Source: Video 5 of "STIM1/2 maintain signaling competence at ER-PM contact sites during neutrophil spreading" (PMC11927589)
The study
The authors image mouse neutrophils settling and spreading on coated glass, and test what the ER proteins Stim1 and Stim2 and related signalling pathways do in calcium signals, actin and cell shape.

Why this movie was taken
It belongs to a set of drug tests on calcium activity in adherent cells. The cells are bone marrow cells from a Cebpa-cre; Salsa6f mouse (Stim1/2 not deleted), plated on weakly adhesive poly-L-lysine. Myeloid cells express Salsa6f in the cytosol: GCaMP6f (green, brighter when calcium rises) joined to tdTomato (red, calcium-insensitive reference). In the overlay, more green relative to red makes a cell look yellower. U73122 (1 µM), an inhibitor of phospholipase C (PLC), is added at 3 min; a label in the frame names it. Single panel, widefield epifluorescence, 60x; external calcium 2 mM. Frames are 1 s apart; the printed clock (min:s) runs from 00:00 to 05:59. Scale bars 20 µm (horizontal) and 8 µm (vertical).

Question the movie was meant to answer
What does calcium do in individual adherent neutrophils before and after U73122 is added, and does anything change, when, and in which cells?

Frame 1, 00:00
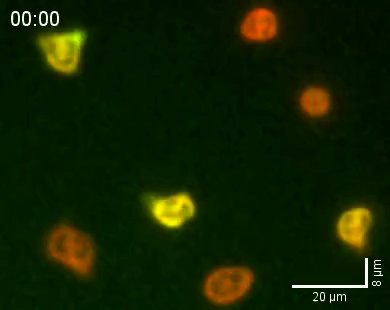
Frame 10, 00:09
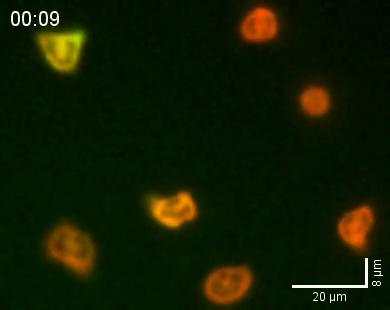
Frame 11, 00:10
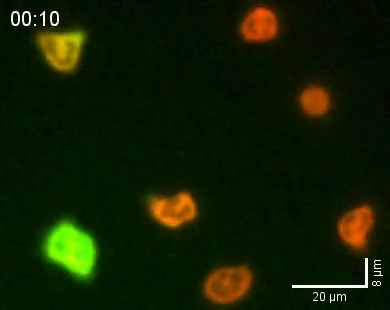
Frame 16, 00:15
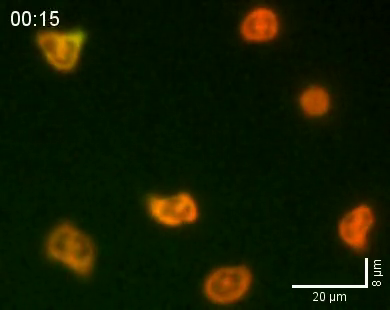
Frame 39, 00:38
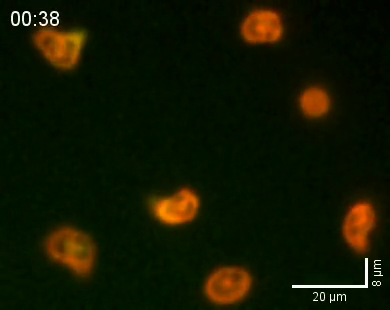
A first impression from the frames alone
A standing high-calcium corner marks the site where a knob and flap later form, and it survives U73122. The corner has a higher GCaMP6f/tdTomato ratio than the body from the first frame. Under U73122 the body nears rest, but a GCaMP6f-rich knob appears beside the corner from about 03:38, peaks near 03:50, then broadens into a flap that rebounds to about 05:15. A local elevation that lasts minutes, precedes the protrusion at the same place and outlasts the spikes suggests a PLC-independent entry route: store-operated or mechanosensitive channels, or a leaky membrane patch (inference). A narrow neck could keep it isolated. Misalignment is less likely to explain a difference lasting this long while the structure itself changes, but one cell cannot settle it.

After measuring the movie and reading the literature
Possible calcium-high knob after phospholipase C block
In one of six neutrophils measured, a small protrusion showed a higher calcium-sensor ratio than the rest of the cell for over two minutes after a drug had stopped the calcium spikes, but a green source other than calcium is not ruled out.

First, what is missing. Whether this signal is calcium, and how calcium would enter, cannot be tested on the file: there are no raw channels, no reporter-free cell, no calcium-free medium, no channel blocker or leak dye, and no second U73122 movie. One test that could be run came out against calcium: at three of six fixed flap pixels, green follows red with nearly the resting slope plus a constant, as an added green source would.

What is seen is real in the pixels, in 1 of 6 cells measured. The triangular neutrophil's upper-right corner was 1.25-1.85 times the body ratio before the drug, while its bottom rim was below the body. No spike occurred in the six cells after about 03:10. The corner then faded to 1.3 times the body near 03:27, within what optical rim bias could give, so an unbroken elevation is not shown. A knob about 3 um farther out appeared near 03:36 and reached 0.92, 2.7 times the body, at 03:50. It became a flap that stayed above the body to the end, with two rebounds.

Simple optics do not explain the knob: the channel offset is the wrong way, comparable pixels in four other cells stay near rest, and the same cell's left protrusion does too. The serious rival is green material that is not the sensor. The corner before drug was body plus a constant, its excess faded as background green fell, and later the ratio excess fell as red filled in. On the other side, the excess grew and changed outline with the flap and rebounded. I put mainly calcium at about 55%, added green at about 30%.

The reader's PLC-independent route is therefore untested. The corner and knob are neighbours in one cell; that one leads to the other is inference.

It did not repeat: 0 of 11 clean tracks in v3, while v4 and v1 cannot test it. The central cell's tail gradient shrank after the drug.

The figures of this experiment, Fig. 3 and Fig. S2 B, were opened. Fig. 3 B shows the structure unmarked, and the passages read do not mention it. The nearest known result is calcium confined to expanding blebs in carcinoma cells, carried by STIM-Orai1 (also 39). What could remain new is one neutrophil example, longer lasting and under U73122.

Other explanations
1. Added green-only material (autofluorescent granule or debris, damaged reporter), about 30%. For: constant offset before drug, fade alongside background green, dilution-like fall, and resting-slope-plus-constant fits. A fixed green-yellow dot beside a cell in v4 shows such objects occur. Against: the excess grows and changes shape with the flap and rebounds. Several such granules moving with cytoplasm could still do this.

2. Optical: misregistration, chromatic focus, black-level clipping of dim red, about 10% as the main cause. For: rim ratios differ by roughly +/-30% in this cell. Against: wrong sense of offset; comparable pixels elsewhere lack the excess; flap red reaches about 220. It may explain the residue near 03:27.

3. Other or mixed causes, about 5%.

Routes if it is Ca2+ (not separable here): bleb-associated store-operated entry (precedent), mechanosensitive entry, leak or wound, incomplete PLC block, U73122 side effects. Trapping of old high-Ca2+ cytosol alone is less likely because the ratio rose from about 0.45 to 0.92 after the body had settled, but this argument holds only if the signal is Ca2+. The corner preceded the drug, so the drug did not create that pole; it could have caused the knob.

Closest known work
Nearest: PMC7817837 (Aoki et al. 2021; opened by passages). Same: GCaMP/RFP ratio higher in an expanding bleb than in the cell body. Differs: DLD1 carcinoma cells, rapid bleb cycles, STIM1-Orai1 entry tested, no PLC inhibitor in the passages read, no pre-existing corner. What would be left as new, if the signal is Ca2+: one neutrophil, minutes-long, under U73122, beside an earlier greener corner.

PMC13083957 (EMBO J 2026; opened by passages). Same: bleb-restricted GCaMP rise, also in migrating Walker256 cells. Differs: not neutrophils, not under U73122 in the passages read.

PMC2877796 (Brasen, Olsen, Hallett 2010; opened by passages). Same: predicts local high Ca2+ in neutrophil-like membrane folds. Differs: a model at sub-second and sub-micron scale.

PMC7007555 (Dictyostelium Piezo and blebs; abstract opening only): a possible mechanosensitive route.

PMC11927589 (source; opened by passages): transients stop; local structure not mentioned in what was read.

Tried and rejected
- Misregistration as sole cause: offset opposite to the other cells, map survives correction.
- Dim-red clipping as sole cause: other cells' pixels lack the excess.
- Corner as pacemaker of body transients: cross-correlation flat between 0 and +1 s after smoothing, so no lead claimed.
- First blob-tracking run locked onto printed letters after frame 180; those blob statistics are discarded and redone with text excluded. Its excess maps and fixed-pixel fits do not depend on the blob tracking and are kept.
- Central cell's tail as a second example: excess (95th percentile/median) falls from 1.34 before to 1.16 after drug, so it does not persist.
- v3/v4 tracks with high local ratio that were edge, overlapping, merged or black-clipped: not counted.

